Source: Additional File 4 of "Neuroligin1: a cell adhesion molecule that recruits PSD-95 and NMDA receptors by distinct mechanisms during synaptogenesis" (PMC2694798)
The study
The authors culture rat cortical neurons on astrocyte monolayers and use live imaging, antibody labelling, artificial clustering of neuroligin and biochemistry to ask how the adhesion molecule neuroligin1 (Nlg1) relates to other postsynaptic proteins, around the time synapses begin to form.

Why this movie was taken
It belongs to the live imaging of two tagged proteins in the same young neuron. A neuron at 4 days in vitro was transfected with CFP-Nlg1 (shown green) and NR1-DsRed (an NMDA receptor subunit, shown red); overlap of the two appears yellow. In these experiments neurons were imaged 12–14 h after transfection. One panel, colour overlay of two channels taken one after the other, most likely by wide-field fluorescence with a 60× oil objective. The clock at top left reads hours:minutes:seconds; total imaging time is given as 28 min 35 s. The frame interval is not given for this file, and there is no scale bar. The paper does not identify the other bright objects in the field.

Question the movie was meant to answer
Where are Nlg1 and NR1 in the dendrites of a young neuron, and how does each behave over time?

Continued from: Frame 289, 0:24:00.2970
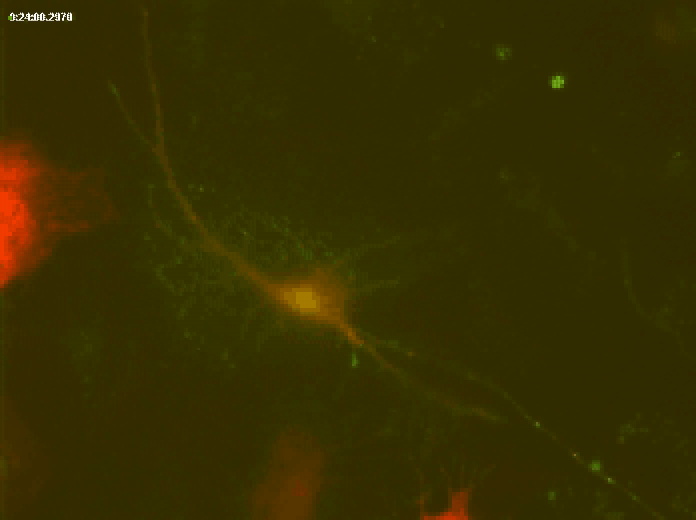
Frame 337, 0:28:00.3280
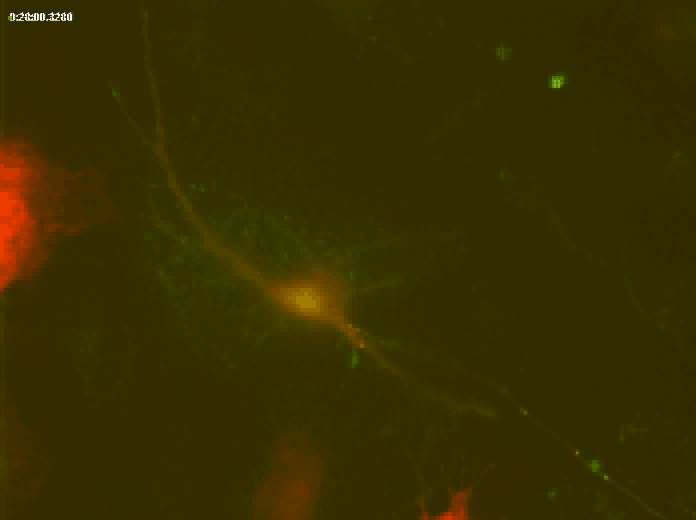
The blurred Nlg1/NR1 punctum that had reached the thin neurite's base sharpens and probably completes the trip to the soma's edge, repeating the delivery seen near 15:40. It covers roughly two thirds of a soma length by 27:20, slowly at first, fastest between about 25:00 and 26:20, then slower again, and at times looks like two spots. The NR1 spots at the adjoining dendrite's base barely move as it passes, so a pull on the tissue is unlikely and intermittent dynein remains the best explanation. It looks increasingly NR1-rich near the soma, but the soma's own NR1 pool and compression make any sorting away of Nlg1 uncertain.

Farther out, a small mixed carrier probably separates from a brighter cluster at about 24:50 and advances by some two fifths of a soma length by 25:45, then pauses. The brighter punctum waits until about 26:20 before stepping inward a shorter way. Carriers that look like one cluster can therefore part again. The punctum beside the stationary body stays fixed, and the Nlg1-bright one just beyond it only creeps.

The far NR1 punctum, the side-process NR1 spot and the Nlg1 tip spot essentially hold position through 27:20.

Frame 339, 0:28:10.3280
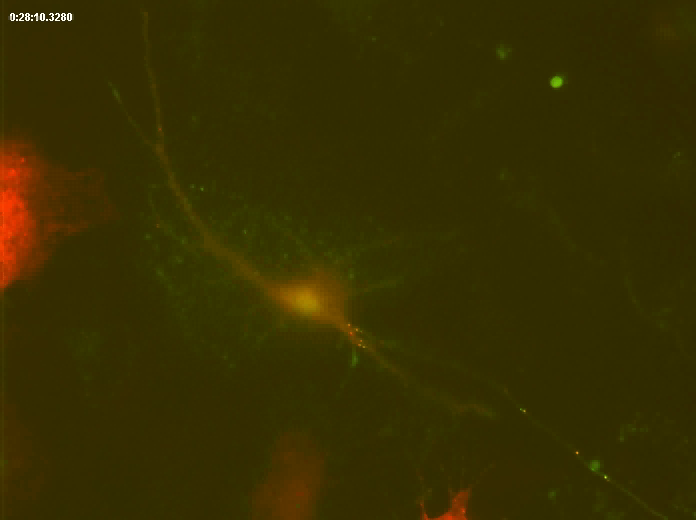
Neither protein clearly redistributes over these ten seconds. The inbound Nlg1/NR1 carrier has probably paused at the soma's edge: an NR1-rich spot stays where the neurite meets the soma, as after the earlier delivery, and doesn't visibly enter. Just distal to it, the dendrite base now resolves into several small NR1-rich spots, some with Nlg1, which again favours separate carriers gathered there over one fused compartment.

On the thin neurite, the innermost clear mixed punctum looks drawn out along the track and perhaps creeps inward. It could be two adjacent carriers, or one that moved between the two channel exposures, but the change is near the resolution limit. The puncta on either side of the stationary body hold still.

The far NR1 punctum and the NR1 spot in the side process are distinct again in their earlier places, so their fading at 28:00 was compression. The Nlg1 tip spot also remains. These pools therefore persist near the end of the recording.

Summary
In this young cortical neuron, small carriers holding both Nlg1 and NR1 move individually along one thin neurite toward the soma, in bursts and pauses, while a mixed punctum farther out stays fixed from about 12:00 on. The longest inward runs each exceed a soma length (16:00–19:40; 20:00–24:00 and on to the soma by 27:20). Mixed carriers probably reach the soma's edge near 09:50, 15:40 and 27:20. Intermittent dynein is the likely motor; fixed neighbours make a pull on the whole neurite unlikely.

The thick dendrites behave differently. In the longest one, an NR1-rich punctum and a small Nlg1-rich spot move separately and both reverse direction. At the base of the adjoining dendrite, NR1-rich and mixed spots make short trips outward and back (02:40, 09:35–10:40, about 20:00–21:00), and several have gathered there by 28:10, where none was distinct at 00:00.

The Nlg1 tip spot is not tethered. It drifts steadily toward the shaft, by about a third of a soma length, mostly before 20:00.

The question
The movie answers partly. NR1 fills the soma and thick dendrites diffusely and forms a few puncta, while Nlg1 is more prominent in fine side processes (00:00). On the thin neurite the two stay coincident during long runs, so some carriers probably hold both. In the longest dendrite they are largely separate: the far NR1 punctum shows only about a third as much Nlg1 contrast as NR1, while thin-neurite puncta show about equal contrast, and a Nlg1-rich spot leaves it at 01:05, returns, passes it near 08:15 and goes on alone after 17:00. Both proteins also occupy slow or stationary clusters. The thin neurite isn't proven to be a dendrite, and wide-field overlap in a compressed movie can't show binding. One cell with overexpressed proteins and no presynaptic marker can't link stopping to synapse formation.

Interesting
1. Every bright long run on the thin neurite is somaward; only a faint NR1-rich spot probably moves outward (15:20–17:00). In the thick dendrites motion goes both ways. Axonal microtubules share one polarity and dendritic ones are mixed (PMC2732917), and dynein can move late endosomes both ways in dendrites (PMC10035078), so the thin neurite may be an axon returning endosomes for recycling or degradation. I'm confident of the bias, not of the cause. Axon and dendrite markers, Rab7 or LAMP1 labelling and dynein inhibition would test it.

2. Carriers meet, travel together and part again (04:30, 13:35, 24:50), and spots gather at a dendrite base without clearly merging. This could be queuing on shared tracks or a sorting site near the soma. I'm moderately confident of the encounters, though focus changes and resolution limit the matching. Labelling recycling endosomes and Golgi outposts, with photoactivated NR1, would show whether cargo is exchanged.

3. Two neurite ends retreat steadily, the Nlg1-tipped process and the adjoining dendrite, each by roughly a third of a soma length, while the field shows no drift. This could be normal exploration or light-induced stress. I'm confident of the retreat and unsure of the cause. Lower light doses, untransfected neighbours and neurexin-expressing partner cells would test stress, overexpression and adhesion.

